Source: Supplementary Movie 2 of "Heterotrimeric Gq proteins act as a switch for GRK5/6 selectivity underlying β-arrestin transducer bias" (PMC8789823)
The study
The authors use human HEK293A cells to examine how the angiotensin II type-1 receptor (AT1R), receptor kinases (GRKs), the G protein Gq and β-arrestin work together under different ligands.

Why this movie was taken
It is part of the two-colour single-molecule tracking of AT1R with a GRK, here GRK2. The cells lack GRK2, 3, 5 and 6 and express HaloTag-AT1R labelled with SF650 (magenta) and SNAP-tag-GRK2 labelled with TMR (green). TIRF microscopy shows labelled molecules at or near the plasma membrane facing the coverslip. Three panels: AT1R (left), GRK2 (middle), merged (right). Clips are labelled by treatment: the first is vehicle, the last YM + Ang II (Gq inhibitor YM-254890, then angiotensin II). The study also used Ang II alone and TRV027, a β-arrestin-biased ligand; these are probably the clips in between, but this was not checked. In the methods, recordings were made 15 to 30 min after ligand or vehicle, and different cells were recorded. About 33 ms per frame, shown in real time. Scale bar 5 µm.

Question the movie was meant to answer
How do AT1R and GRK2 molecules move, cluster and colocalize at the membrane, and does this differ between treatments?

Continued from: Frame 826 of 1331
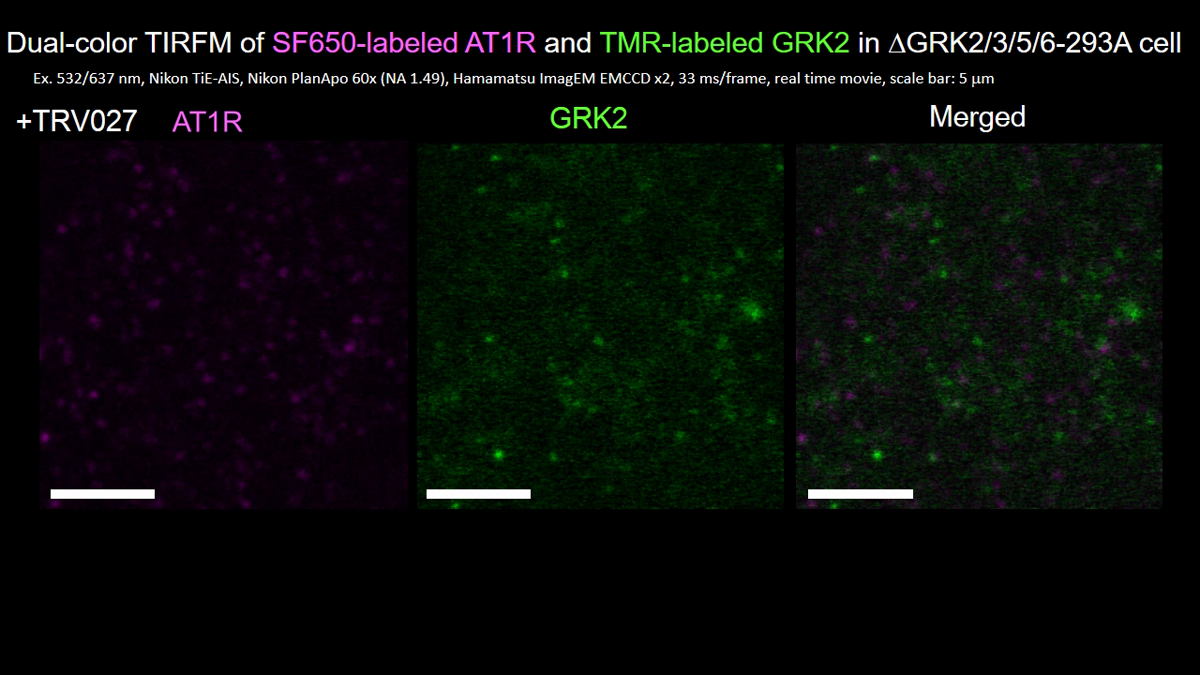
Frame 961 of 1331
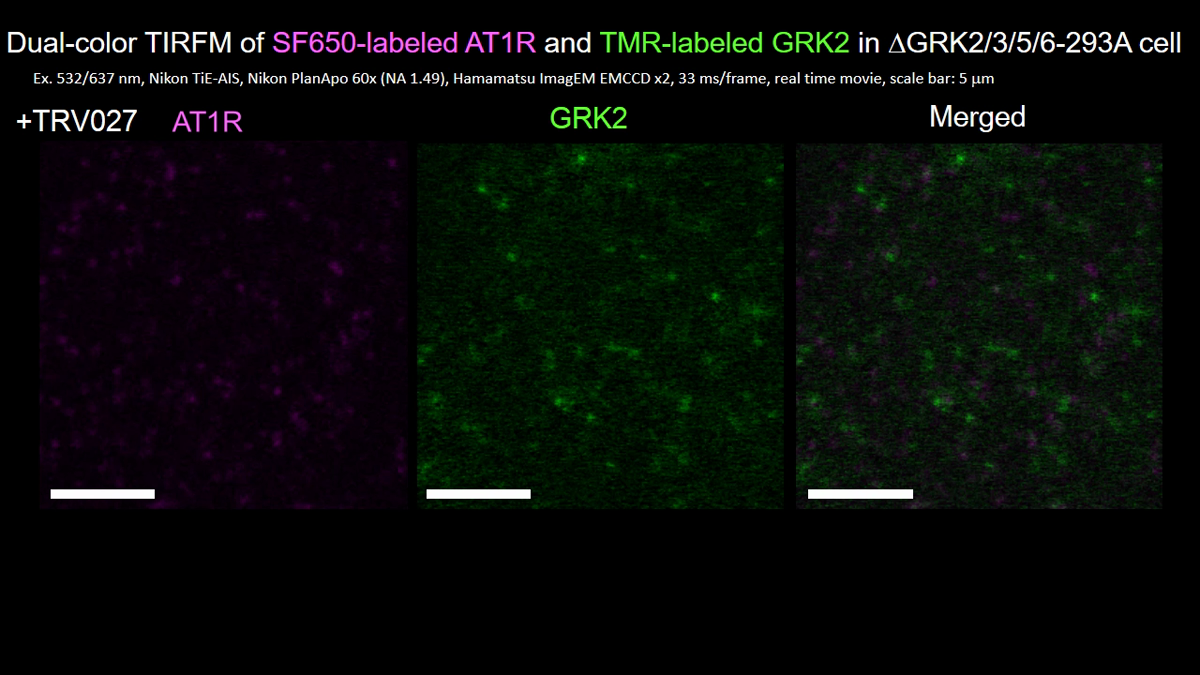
Under TRV027, GRK2 keeps exchanging at the membrane, and one very bright GRK2 signal switches on and off beside a receptor that stays put. Over these 4.5 s, that signal appears at one site for about 0.3 s, returns 0.2 s later, returns again for a few tenths of a second about 0.5 s after that, and flashes once more. It lies about 0.25 µm from an AT1R spot that holds its place throughout. Such repeats at one place fit one molecule blinking, or kinases rebinding at a docking site near the receptor.

Other GRK2 stays lack clear AT1R. One site is occupied in every sample, its brightness roughly doubling and then halving, as if a second molecule came and went; that fits inert label on the glass less well. Two others last about 2 to 3 s and empty in the last second and a half, while another near the top edge is seen for more than 2 s. Lipid or Gβγ could be anchoring them.

The GRK2-rich structure keeps or slightly regains its signal for about 2.5 s, then loses more than half over the next 2 s. This suggests gradual disassembly or a vesicle sinking out of the TIRF zone, though bleaching could contribute.

Most AT1R remains dispersed and rearranging, without large clusters. One late GRK2 spot appears to overlap AT1R only briefly, consistent with a short encounter or chance crossing.

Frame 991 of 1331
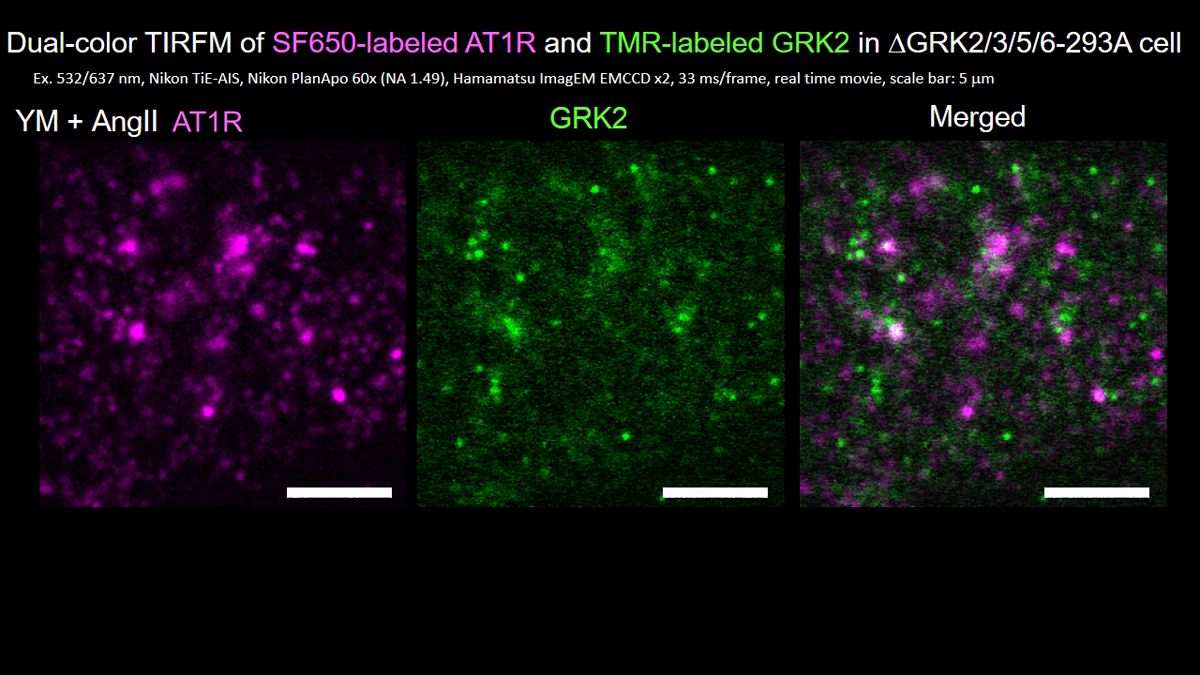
The movie now shows a different cell, given angiotensin II with Gq blocked, and AT1R is still gathered into bright clusters among many dim, dispersed spots. YM-254890 keeps Gq bound to GDP, so these receptors should bind agonist without freeing Gq's βγ subunits. If the clusters are coated pits or endosomes, gathering may not need Gq activity. This weakens my earlier suggestion that little active Gq explained the lack of clusters under TRV027, though cell differences or a higher receptor level could also account for it.

GRK2 still reaches the membrane zone as sharp single spots and small groups, most of them off AT1R. It overlaps strongly with one bright AT1R cluster and more weakly with another, and lies beside a third, while most other large clusters carry little GRK2. Gβγ from other G proteins, or contact with agonist-bound receptors themselves, could recruit the kinase; autofluorescent endosomes could mimic shared signal. One frame cannot show whether these contacts last.

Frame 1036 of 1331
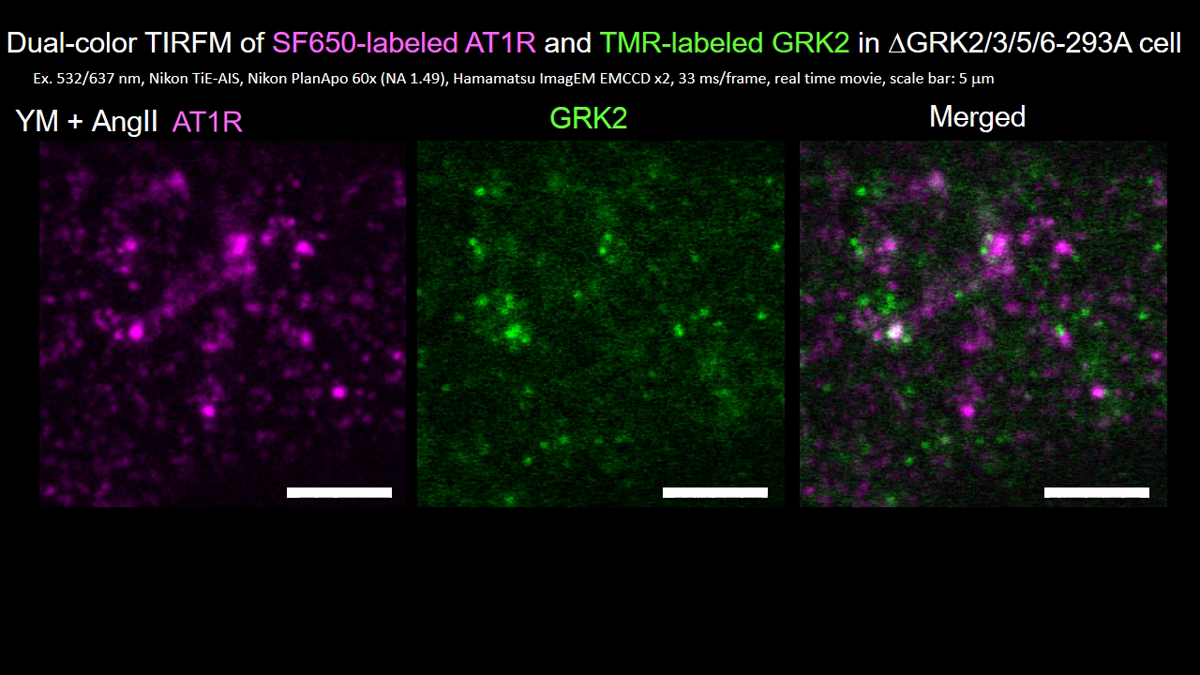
With Gq blocked, GRK2 keeps returning to the surroundings of some AT1R clusters, as if several kinases visit one neighbourhood rather than one staying bound. The clip opens on a held image, so this covers only about 0.75 s of motion. The strongly shared cluster keeps GRK2 in every sample, varying by about a fifth around its mean while the AT1R spot stays fixed. GRK2 spots within about 1 µm of it change far more, nearly doubling in signal within about 0.2 s. Those neighbours must be real arrivals, whereas the steadier signal on the cluster itself could be bound kinase or partly autofluorescence.

At the edge of the large central cluster, GRK2 haze sharpens into spots whose number and brightness change within about 0.25 s, so this cluster is visited too. Another GRK2 group beside a receptor spot brightens, then loses about three quarters of its signal within 0.3 s, leaving one or two spots. At other receptors in these knockout cells, GRK2 that cannot bind Gβγ hardly supports β-arrestin recruitment (PMC11220067), so Gβγ from Gi or other YM-insensitive G proteins could be recruiting the kinase; agonist-occupied AT1R itself remains possible.

Many GRK2 spots away from clusters disappear, consistent with brief visits. The large AT1R clusters hold position, while a faint AT1R band becomes clearer between two of them, perhaps a tubular endosome or a membrane fold.

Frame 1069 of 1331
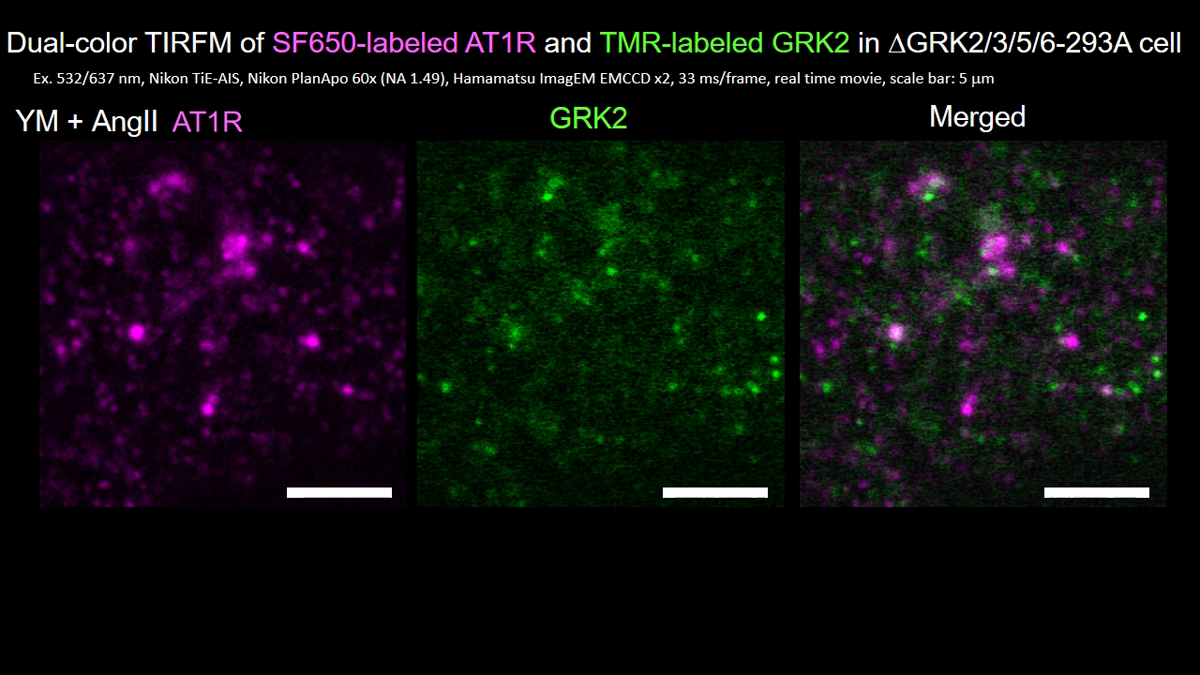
With Gq blocked, GRK2 gathers beside AT1R sites in sub-second bursts while the receptor structures themselves change. Around the strongly shared cluster, extra GRK2 spots crowd in for about 0.6 s, then nearly half of their signal is lost within about 0.2 s. GRK2 on the cluster itself falls by about a third but does not leave its steady AT1R spot. Beside the receptor cluster on the opposite side of the field, a GRK2 group brightens to a peak about 0.5 s in and loses more than half its signal in the next 0.3 s, while its AT1R spot becomes more compact and shifts slightly. Losing several kinases at once fits unbinding better than bleaching of one dye, perhaps as receptor tails become phosphorylated or pass to β-arrestin, though neither is visible here.

GRK2 then appears beside the uppermost AT1R cluster within 0.2 s, so visits also start without Gq activity. Another AT1R cluster, low in the field toward one side, loses about a third or more of its signal within 0.2 s, then moves about 0.4 µm over the next half second. So sudden a loss from a many-receptor structure suggests that part of it left or sank, as when an endosome pinches off, rather than bleaching. The AT1R band largely fades, suggesting a transient membrane or endosome approach rather than a fixed tubule.

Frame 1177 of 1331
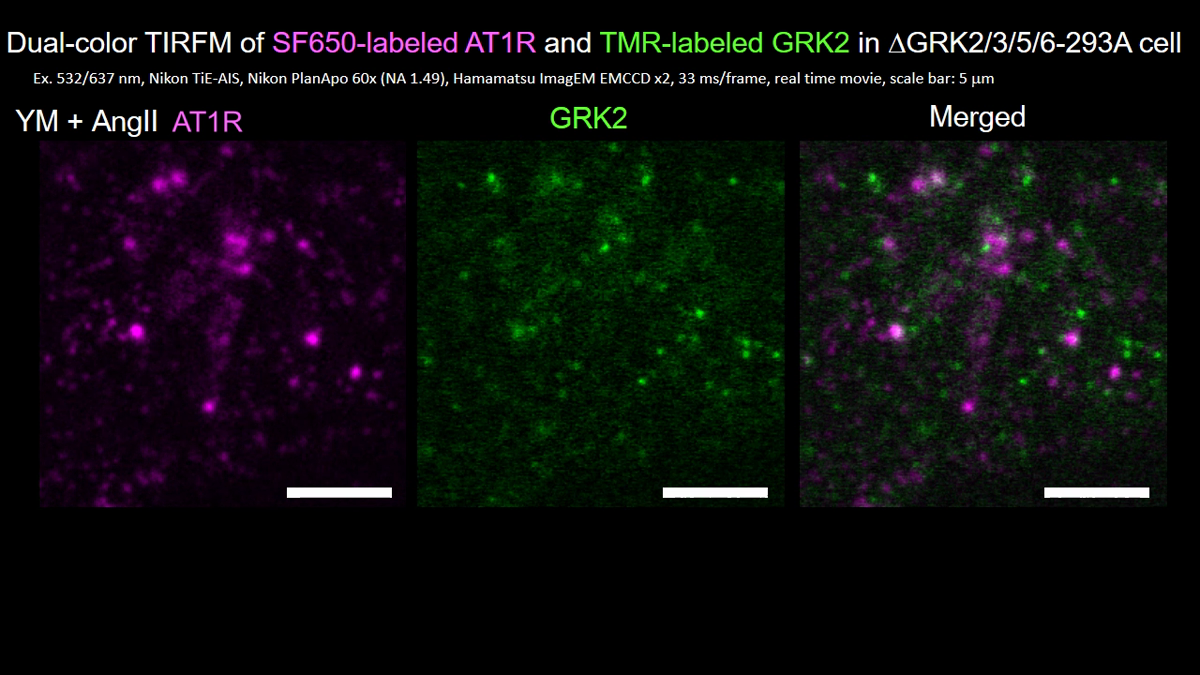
With Gq blocked, GRK2 still stays at particular AT1R sites, and some receptor-bearing structures now move. The strongly shared cluster carries GRK2 in every sample over about 3.6 s, rising modestly for 1 to 2 s and then falling to about three quarters of its starting level while its AT1R stays fixed and dims only about a tenth. Kinases may be exchanging there, although slow bleaching of a lasting assembly could look similar. GRK2 spots also recur around the central cluster.

Low toward one side, GRK2 overlaps a small AT1R spot for about 2 s, then the overlap is lost. That AT1R spot dims, then brightens again and travels about 0.8 µm in 1.5 s, mostly in the last 0.6 s. It can be followed without a break, so it is probably an endosome released from a tether after the kinase left.

The uppermost AT1R cluster resolves into two spots about 1 µm apart, because one of them more than doubles in signal over about 1.5 s, as receptors or a loaded endosome arrive there. A new faint AT1R band also appears below the central cluster, supporting shifting membrane or endosomes. Away from clusters, some GRK2 sites stay occupied for most or all of the interval without clear AT1R.

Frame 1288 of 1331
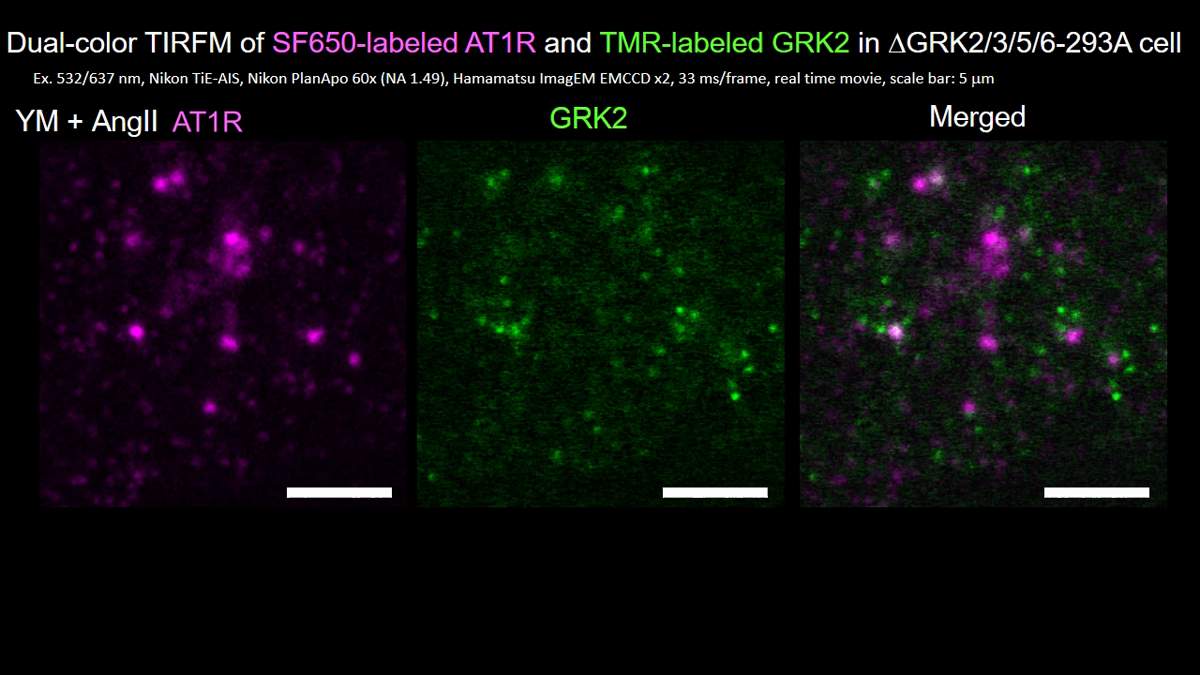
With Gq blocked, AT1R compartments are still being remodelled while GRK2 returns to only some of them. Over about 3.7 s, the AT1R band below the central cluster gives way within roughly 1.2 s to a compact spot at its lower end, which persists with only a faint tail. A tubular endosome retracting or settling near the membrane could do this, as could receptors being gathered into a pit. The small mobile AT1R spot brightens as it drifts nearly 1 µm over about 2 s, then stops and loses about half its signal, consistent with an endosome nearing the membrane and then leaving the TIRF zone, or bleaching.

The strongly shared cluster carries GRK2 in every sample, with extra spots beside it at the end. Only one of the two uppermost AT1R spots carries a lasting GRK2 haze, so receptor density alone may not set recruitment, though autofluorescence could contribute. GRK2 around the central cluster is intermittent and falls by about half or more, while its AT1R holds. A bright GRK2 visitor arrives beside another AT1R spot about 2.5 s in, and small groups follow there. Elsewhere, one GRK2 site stays occupied for the whole interval with little or no AT1R, so Gβγ or lipid docking may also operate.

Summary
In other work, agonist-bound AT1R activates Gq, whose freed Gβγ helps bring GRK2 from the cytosol to phosphorylate receptors. The clips show different cells, so they are not one time course; each gives about 9.2 s of motion between held images.

Under vehicle (0 to about 10.7 s), AT1R stayed mostly dispersed and rearranging. GRK2 made many brief visits and some stays of seconds, usually off receptors, with one contact of about 0.8 s. Under angiotensin II (10.7 to 21.9 s), some AT1R sat in fixed clusters among dispersed spots, a new cluster formed, and clusters lost signal unevenly. GRK2 remained sparse, with one lasting shared spot and another held site beside an AT1R patch. Under TRV027 (21.9 to 32.7 s), AT1R stayed dispersed; GRK2 mostly dwelt off receptors but shared one AT1R site for about 2 s and flashed repeatedly beside a fixed receptor. With Gq blocked plus angiotensin II (from 32.7 s), AT1R was again clustered, some receptor structures moved or reshaped, and GRK2 gathered in bursts around certain clusters. Most gradual AT1R dimming fits bleaching; abrupt or uneven losses probably include departures.

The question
Partly. AT1R is dispersed under vehicle and TRV027 (frames 1, 664) but clustered under angiotensin II, with or without Gq inhibitor (frames 463, 1036, 1288). Leaving out the most strongly shared sites, GRK2 spots are about three to four times denser within 0.4 µm of bright AT1R clusters than at displaced control positions in both clustered cells, though membrane lying closer to the glass could raise both signals. No such excess appears around the brighter AT1R spots under TRV027, and vehicle is unclear. GRK2 can therefore gather near receptor clusters while Gq is blocked, but this does not show that agonist recruits it without G proteins: at other receptors GRK2 needs Gβγ to support β-arrestin recruitment (PMC11220067), and Gi could supply it. Nor is clustering a clean sign of ligand, because the companion GRK5 recordings show bright AT1R clusters even under vehicle and under TRV027. GRK2 makes brief and longer visits in every treatment. One cell per treatment, uneven labelling and expression, and clips of 9 s prevent firm diffusion rates, dwell times or treatment differences.

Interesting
1. With Gq blocked, several GRK2 molecules crowd within about 1 µm of the same AT1R cluster for a few tenths of a second, while the signal on the cluster changes more slowly (frames 1015–1288). Kinases may exchange on receptors, or use Gβγ from Gi around them. The bursts are fairly certain; the cause is not. Test with pertussis toxin, a Gβγ-binding-deficient GRK2 and single-molecule dwell analysis.

2. GRK2 holds fixed sites for seconds without clear AT1R in every treatment, and a receptor sometimes joins the kinase rather than the reverse (vehicle, frames 166–187). Lipid or Gβγ docking, unlabelled receptors or label stuck to glass could explain the sites. Confidence is moderate for the dwell, low for the mechanism. Test with mutants in GRK2's PH domain (its lipid- and Gβγ-binding region) and labelled cells lacking SNAP-GRK2.

3. With Gq blocked, one AT1R spot abruptly loses signal, is visited by GRK2, then travels more than 1.5 µm in about 3.5 s after the overlap ends (frames 1042–1240), while a nearby AT1R band gives way to a compact spot. Clusters may include pits and endosomes, with GRK2 choosing a stage. Confidence is high for movement, low for identity. Test by co-imaging clathrin, Rab5 and β-arrestin.

